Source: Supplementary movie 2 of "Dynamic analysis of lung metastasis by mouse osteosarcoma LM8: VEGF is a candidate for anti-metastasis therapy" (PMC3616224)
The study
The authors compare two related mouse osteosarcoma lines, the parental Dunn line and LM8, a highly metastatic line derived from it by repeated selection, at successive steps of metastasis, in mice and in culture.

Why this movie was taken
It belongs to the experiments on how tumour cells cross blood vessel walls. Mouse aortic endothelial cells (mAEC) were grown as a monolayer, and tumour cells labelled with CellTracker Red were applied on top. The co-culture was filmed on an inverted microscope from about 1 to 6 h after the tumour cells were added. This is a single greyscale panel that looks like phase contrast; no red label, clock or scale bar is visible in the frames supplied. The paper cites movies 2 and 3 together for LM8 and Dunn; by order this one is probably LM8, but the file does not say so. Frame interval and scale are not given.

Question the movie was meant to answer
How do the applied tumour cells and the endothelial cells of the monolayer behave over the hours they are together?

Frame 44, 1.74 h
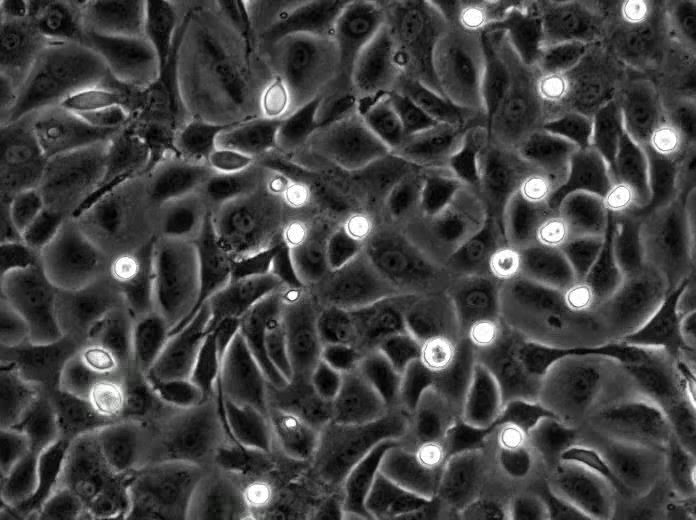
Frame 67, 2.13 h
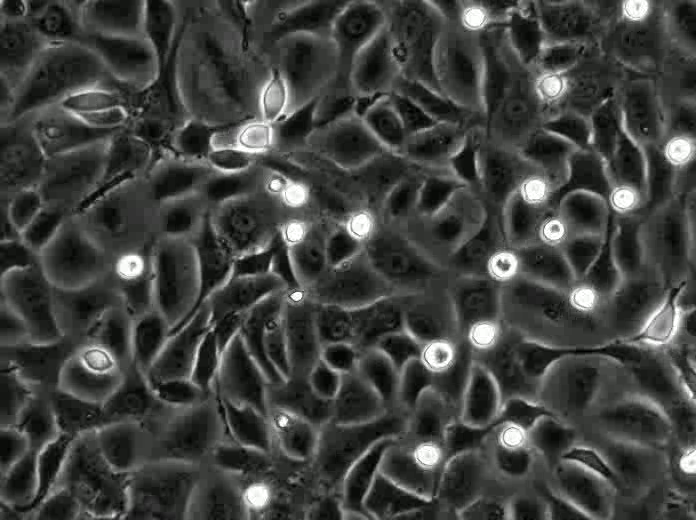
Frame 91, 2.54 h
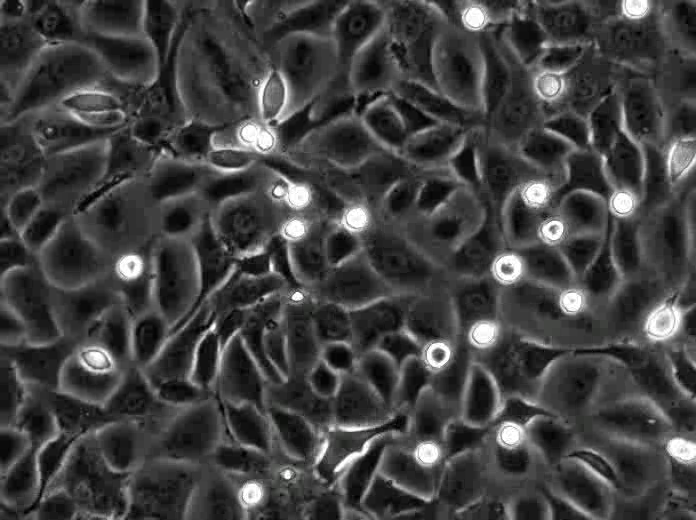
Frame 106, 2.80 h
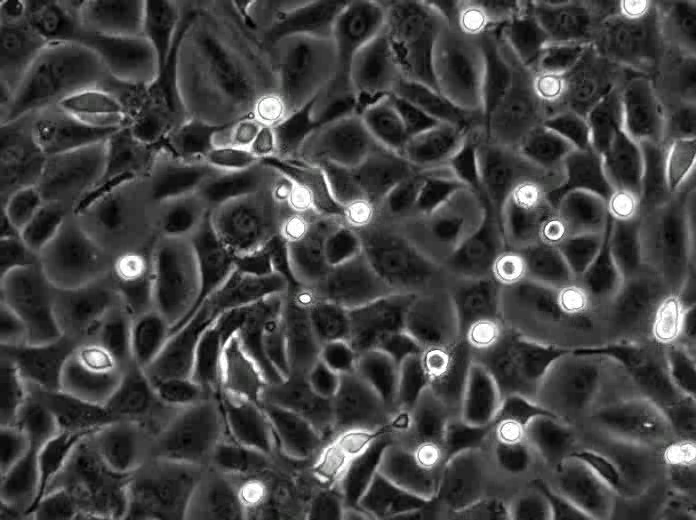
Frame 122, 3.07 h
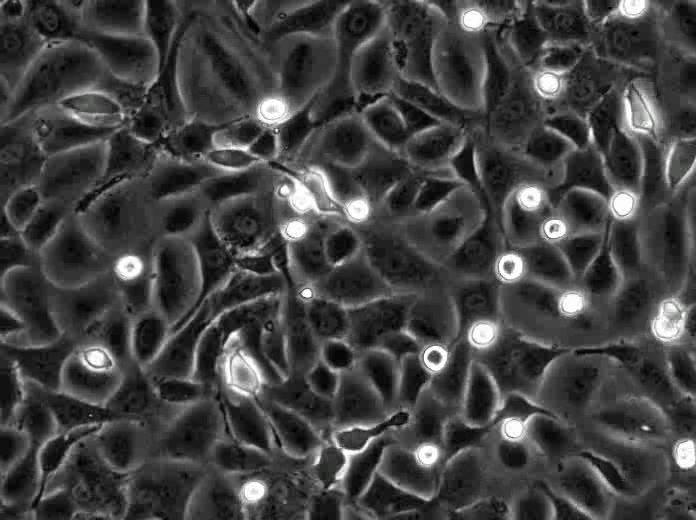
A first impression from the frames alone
A traced roaming cell switches to a grey wedge and then loses its distinct outline near the edge of the field. Seen: a round cell followed over the sheet develops a point, greys within about 20-30 minutes and fits between sheet cells by 2.54 h. After about 3 h I can no longer pick it out in the contact sheets. Inference: it flattened enough to look like endothelium (intercalation or passage beneath), or it left the field. It is the best crossing candidate because its earlier position on top was seen.

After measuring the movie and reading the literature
Drifting tumour cell flattens into the endothelial sheet
One of 19 round cells followed on a layer of blood-vessel lining cells drifted in, settled, became pointed and over about an hour flattened into a dark tile resembling its neighbours; it was not lost, but stayed visible at the frame edge to the end of the film.

Untested first: there is no red channel and no depth information, so neither tumour identity nor position in the sheet can be checked here. What follows concerns one cell of 19 full-size round cells followed in this movie.

The first reader saw a round cell turn into a grey wedge at the right margin and lost it after about 3 h. Most of this is real; the disappearance is not.

The cell enters at the top right at frame 13 and slides over the sheet at about 7 micrometres a minute on the Fig. 3c scale, which supports its having been loose and on top. It settles beside a pale seam between sheet cells with no obvious hole beforehand, and is almost still from about 1.9 h. It becomes pointed at about 2.2-2.4 h. Its interior falls from 213 at 2.33 h to 159 at 2.54 h, 91 at 2.79 h and 43 at 3.54 h, below the frame median of about 55; shifting the box changes nothing. Greying therefore takes about 1.2 h, not 20-30 minutes. A settled round control stays near 250.

It remains to the last frame as a polygon cut by the frame edge, sharing bright seams and corners with neighbours. Drift of 6 pixels does not remove it. The reader was probably misled by a neighbour rounding up and dividing beside it.

The best explanation is spreading into the sheet, or intercalation (about 62%). Lying flat on top, passage beneath, or a detached endothelial cell re-spreading remain open. Against a general claim: the other 18 cells did not end flat in the sheet. One of those greyed, rounded up and divided, so greying alone does not prove entry. In the Dunn movie two cells greyed into polygons and one became bright again, so it is not peculiar to LM8; I compare no rates.

The paper scores attachment, endothelial mitosis and passage through pores (Figs 3, 4), but the text I read does not describe flattening, and its 6-h panel does not mark this cell as attached. The behaviour is well documented elsewhere: phase-white cells darken as they incorporate, in 40-60 minutes for a breast line, lying between endothelial cells by confocal; uveal melanoma cells intercalate at junctions. One targeted search found no osteosarcoma description.

What is left as new is small: one presumed osteosarcoma cell doing a known thing, its wedge formed before the visible neighbour divided. Events beyond the margin are unseen.

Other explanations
1. It left the field or was lost: about 1%. Refuted; borders continuous to frame 296, drift only 6 px.
2. It flattened on top without entering the plane: about 14%. For: no z data. Against: shared seams and corners, sheet-level grey, no underlying borders seen through it.
3. It crossed under the sheet: about 7%. For: phase-dark end state. Against: its own bright borders persist with no neighbour seen closing over it; published confocal of the similar stage shows cells between endothelial cells, not under them.
4. A detached endothelial cell re-spreading: about 15%. For: it behaved unlike 18 of 19 round cells; endothelial cells added on top also incorporate, at a pace resembling some tumour cells. Against: most loose cells were applied tumour cells by design. Only the red label could settle it.
5. A sheet cell in mitosis: under 1%. Refuted by the track in from the top edge and no division; true mitoses are seen nearby.

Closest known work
Nearest: PMC4183660 (Hamilla 2014; opened, passages read): phase-white tumour cells on HUVEC turn phase-dark as they spread into the sheet, 40-60 min for MDA-MB-231, about 15 min A375, about 50 min SW1990; confocal places them between endothelial cells. Same: the sequence, seen by phase contrast. Differs: cell types, label, many cells, confocal. Left as new: only that one presumed osteosarcoma cell looks the same.
PMC4266671 (uveal melanoma; opened, passages read): cells intercalate only at junctions, flatten to an endothelial shape, stay long, then move under. Same: tile-like end state. Differs: DIC, gels, later passage beneath.
PMC10605101, PMC8199973, PMC6433661 (not opened; abstract openings): intercalation of melanoma and breast cells.
PMC5928379 (not opened; abstract opening): osteosarcoma transendothelial migration with stem cells; no intercalation in the part shown.
PMC3616224: the source, opened.

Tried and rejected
First tracker used too tight a link limit; fixed. Two of three control seeds in a check failed; only (482,331) is used. First census printed nothing. The rerun called two of 19 full-size cells lost; a picture check showed one of these, (359,225), still round and bright at 296, so my first guess that it joined a clump was wrong. The tracker also linked (275,100) straight through its greying and division, so a check alone is unreliable and the 1 of 19 rests on the montage by eye. Fixed boxes on the Dunn cells fell from 171 to 49 and from 233 to 30 by frame 180, but then rose and fell (88-101 and 62-95 at frames 230-280; 61 and 33 at 298), as the cells moved under the box, focus shifted and one re-brightened; I do not use them as a rate. No LM8-Dunn comparison is made.

